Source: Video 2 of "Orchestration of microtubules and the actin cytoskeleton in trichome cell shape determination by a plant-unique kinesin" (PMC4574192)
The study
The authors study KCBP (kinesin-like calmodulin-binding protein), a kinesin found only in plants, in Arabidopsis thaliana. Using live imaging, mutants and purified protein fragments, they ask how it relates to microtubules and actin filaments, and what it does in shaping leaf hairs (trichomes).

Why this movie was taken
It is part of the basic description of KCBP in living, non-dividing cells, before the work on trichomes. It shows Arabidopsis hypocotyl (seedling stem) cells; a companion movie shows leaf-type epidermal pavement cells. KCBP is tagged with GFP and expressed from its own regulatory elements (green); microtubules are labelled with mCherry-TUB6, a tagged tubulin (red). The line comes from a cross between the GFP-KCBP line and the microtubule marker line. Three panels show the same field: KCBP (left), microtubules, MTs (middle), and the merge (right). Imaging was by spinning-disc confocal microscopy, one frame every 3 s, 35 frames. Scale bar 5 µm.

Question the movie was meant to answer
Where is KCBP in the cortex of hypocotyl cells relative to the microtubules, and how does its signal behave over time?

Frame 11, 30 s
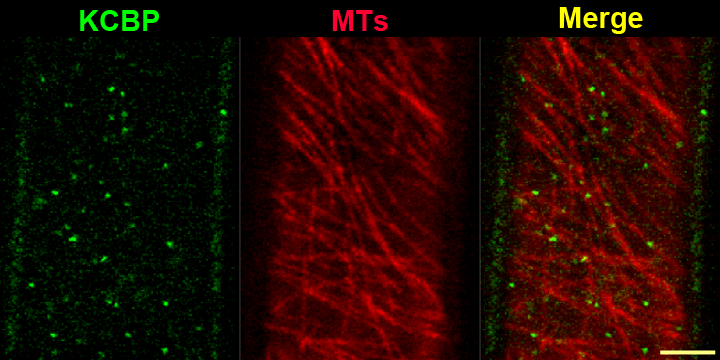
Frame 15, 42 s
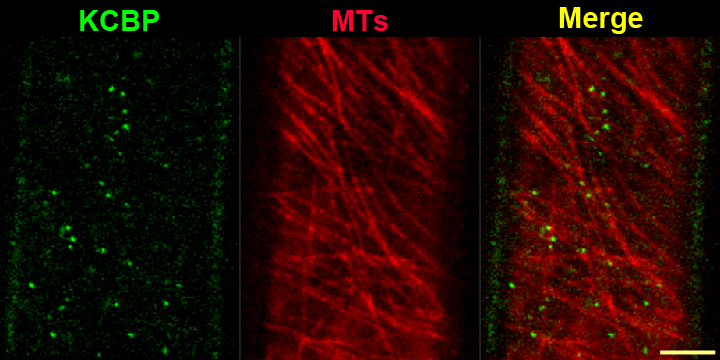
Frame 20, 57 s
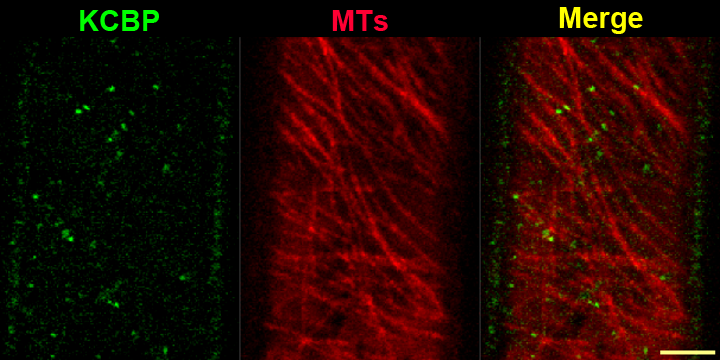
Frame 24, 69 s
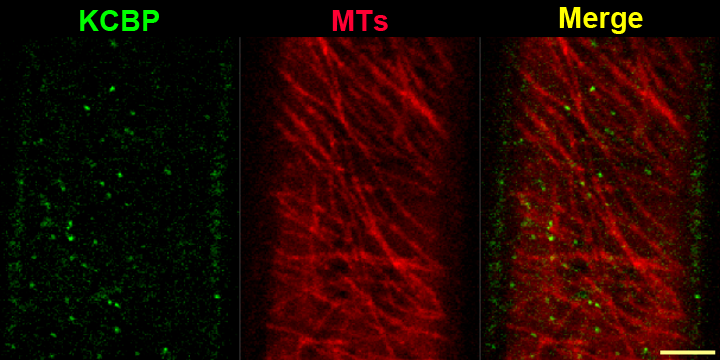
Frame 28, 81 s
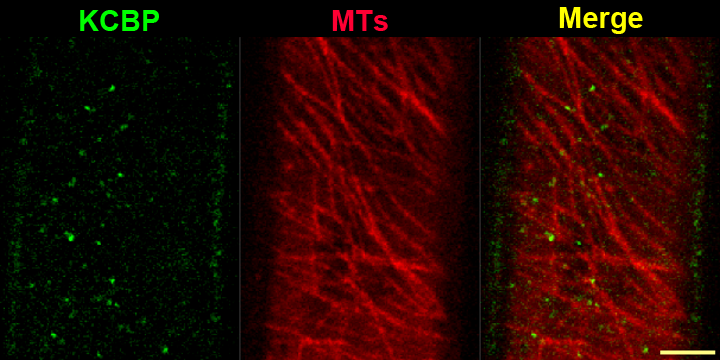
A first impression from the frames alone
One KCBP cluster leaves a microtubule bundle, travels about 1.5 to 2 µm, then parks in a tubulin-poor spot for about 30 s. Seen: the cluster sits on the transverse bundle to about 33 s, elongates at 36 s and moves off as one spot until about 57 to 60 s. A punctum then stays at that stopping place through 63 to 69 s, and a punctum at the same place is still visible at 72 to 84 s and faintly to about 93 s. No filament is clearly resolved along the path. Known: purified KCBP moves at about 0.05 to 0.13 µm/s, which includes the speed seen here (about 0.07 µm/s). Inference: leaving a bundle, moving and being captured looks like a handover between a microtubule and another cortical structure such as actin, a membrane site or a small organelle. This is the only clear sustained transport, and the long parking argues against free diffusion.

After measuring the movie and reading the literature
A motor cluster glides, then stops and dims
In one cell, one bright cluster of the plant motor KCBP appears to glide about 1.7 micrometres in 21 seconds, starting along a microtubule, and a dimmer spot then stays near the stopping place for about 40 seconds, an event that lies inside the box behind the paper's own kymograph.

The weak points come first. This is one event in one cell. At four link settings the automatic tracker splits the run at frames 13 to 15, because two spots lie side by side at frame 15. The tests that would settle the first reader's idea, namely faster imaging, actin and membrane markers, and motor-dead or FERM-deleted KCBP, cannot be run on these movies.

What is seen is still notable. Joined by eye, a bright KCBP cluster moves 1.67 µm in 21 s (0.080 µm/s, straightness 0.88). Near-equal brightness across the disputed step (114, then 116) favours one object. Under equally generous linking, other 21-s windows reach at most 1.55 µm, with a 99th percentile near 1.0. A spot then stays near the stopping place for about 40 s, and the tracker joins the later half of the run to this parking over 19 frames. But the spot keeps only 0.58 of its brightness, below all 11 other tracks measured, so part of the cluster left or another spot replaced it.

The path is half explained. Averaged tubulin shows an oblique ridge beside the first half (random lines match it 2.5 % of the time, lines at the same angle 8.3 %). On the last half no ridge stands out (20 % and 35 %). Nor do runs here generally sit on resolved microtubules: 4 of 7 other runs show no convincing ridge. The resting place is poor in tubulin, yet long-lived spots are not concentrated in such places: 3 of 28, against 23 % of random placements. Of 10 runs that could be followed afterwards in two movies, this alone ends in a clearly poor spot; in Video 1 it is 0 of 5. Nor is it the only transport.

The most likely reading, at about 55 %, is ordinary: a rare long run that begins along a microtubule, followed by a stop and partial loss. Purified KCBP moves in bursts between pauses at 3±1.5 µm/min, with ~8 also cited; 4.8 µm/min fits. Track, polarity and the cause of stopping are inferred or unknown. Handover to actin or membrane is neither shown nor excluded.

The source paper has, by eye, already plotted this event: its hypocotyl kymograph box contains the path, and my reconstruction resembles the published traces, including the band arrowed as moving along microtubules. The text reports moving and dwelling particles and the histograms include this tail. Only the pairing of run and low-tubulin stop in one particle is unreported, and that is a single ambiguous case.

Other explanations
1. Two particles joined by eye (an earlier one ending near f13-15 and another moving 0.95 µm from f15 and parking): about 20 %. For: linker result and two spots at f15. Against: bright peak 114 then 116 across f15-16, and smooth advance in the rebuilt kymograph.
2. Parked punctum is a different particle from the runner: about 20 % (can combine with others). For: brightness 0.58, lowest against 11 other tracks; 4.3 px jump f20-21; earlier punctum near the site. Against: linker joins f15-33 without a gap.
3. Handover to actin, membrane or organelle (first reader): about 10 %. For: no resolved filament on the last half, about 40 s dwell at low tubulin. Against: no marker; low-tubulin dwelling is not enriched (3 of 28 long tracks below 0.8, 23 % of random placements); 1 of 10 followed runs in two movies ends below 0.6.
4. Carried by a shrinking microtubule end or by a compartment such as those in a check: about 8 %. For: tubulin at the stop falls as the spot arrives. Against: the ridge beside the path persists; no end resolved.
5. Diffusion: about 5 %. The 1e-14 figure in a check uses the mostly stationary population and is not a valid bound for a free particle, so I do not rely on it.
6. Drift, focus or encoding artefact: about 1 %.

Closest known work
Nearest: PMC4574192 (the source, opened): the event appears to be plotted in its kymograph; left as new is only the pairing of run and low-tubulin stop, n = 1 and ambiguous. Next: PMC3689661 (opened): purified KCBP dimers move to minus ends in bursts between pauses, 3±1.5 µm/min, with ~8 cited; same stop-and-go, but microtubule gliding in vitro. PMC8298521 (opened): moss KCHb runs along microtubules at 463 nm/s; a different kinesin, faster, no parking in the passages read. PMC10656550 (opened): cortical CesA/STL compartments move with shrinking microtubule ends; different protein. PMC5074588 (opened): TCS1, a KCBP partner, punctate on cortical microtubules; no motility in passages read. PMC5852081 (abstract only): OsKCH2, processive kinesin-14. Searches for KCBP cargo transport in moss returned none; one may exist outside this index.

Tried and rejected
Drift: rejected. Chance linking of random detections: rejected, but this does not exclude joining two real neighbours. 'Only transport': rejected. 'No filament': rejected only for the first half; my earlier whole-path ridge test (random p 0.011, same-angle p 0.057) was driven by that half. An early along-line kymograph of tubulin showed no filament, its line lying off the ridge. The first comparison (maximum 1.03 µm) used 5-px links that would also have cut this run; redone with wider links, maximum 1.55 µm. Other runs along resolved microtubules: failed for 4 of 7 other runs, (166,168), (119,116), (78,246), (61,222); (109,139) random p 0.061. Tubulin-poor dwelling as a class: 3 of 28 long tracks, fewer than random.

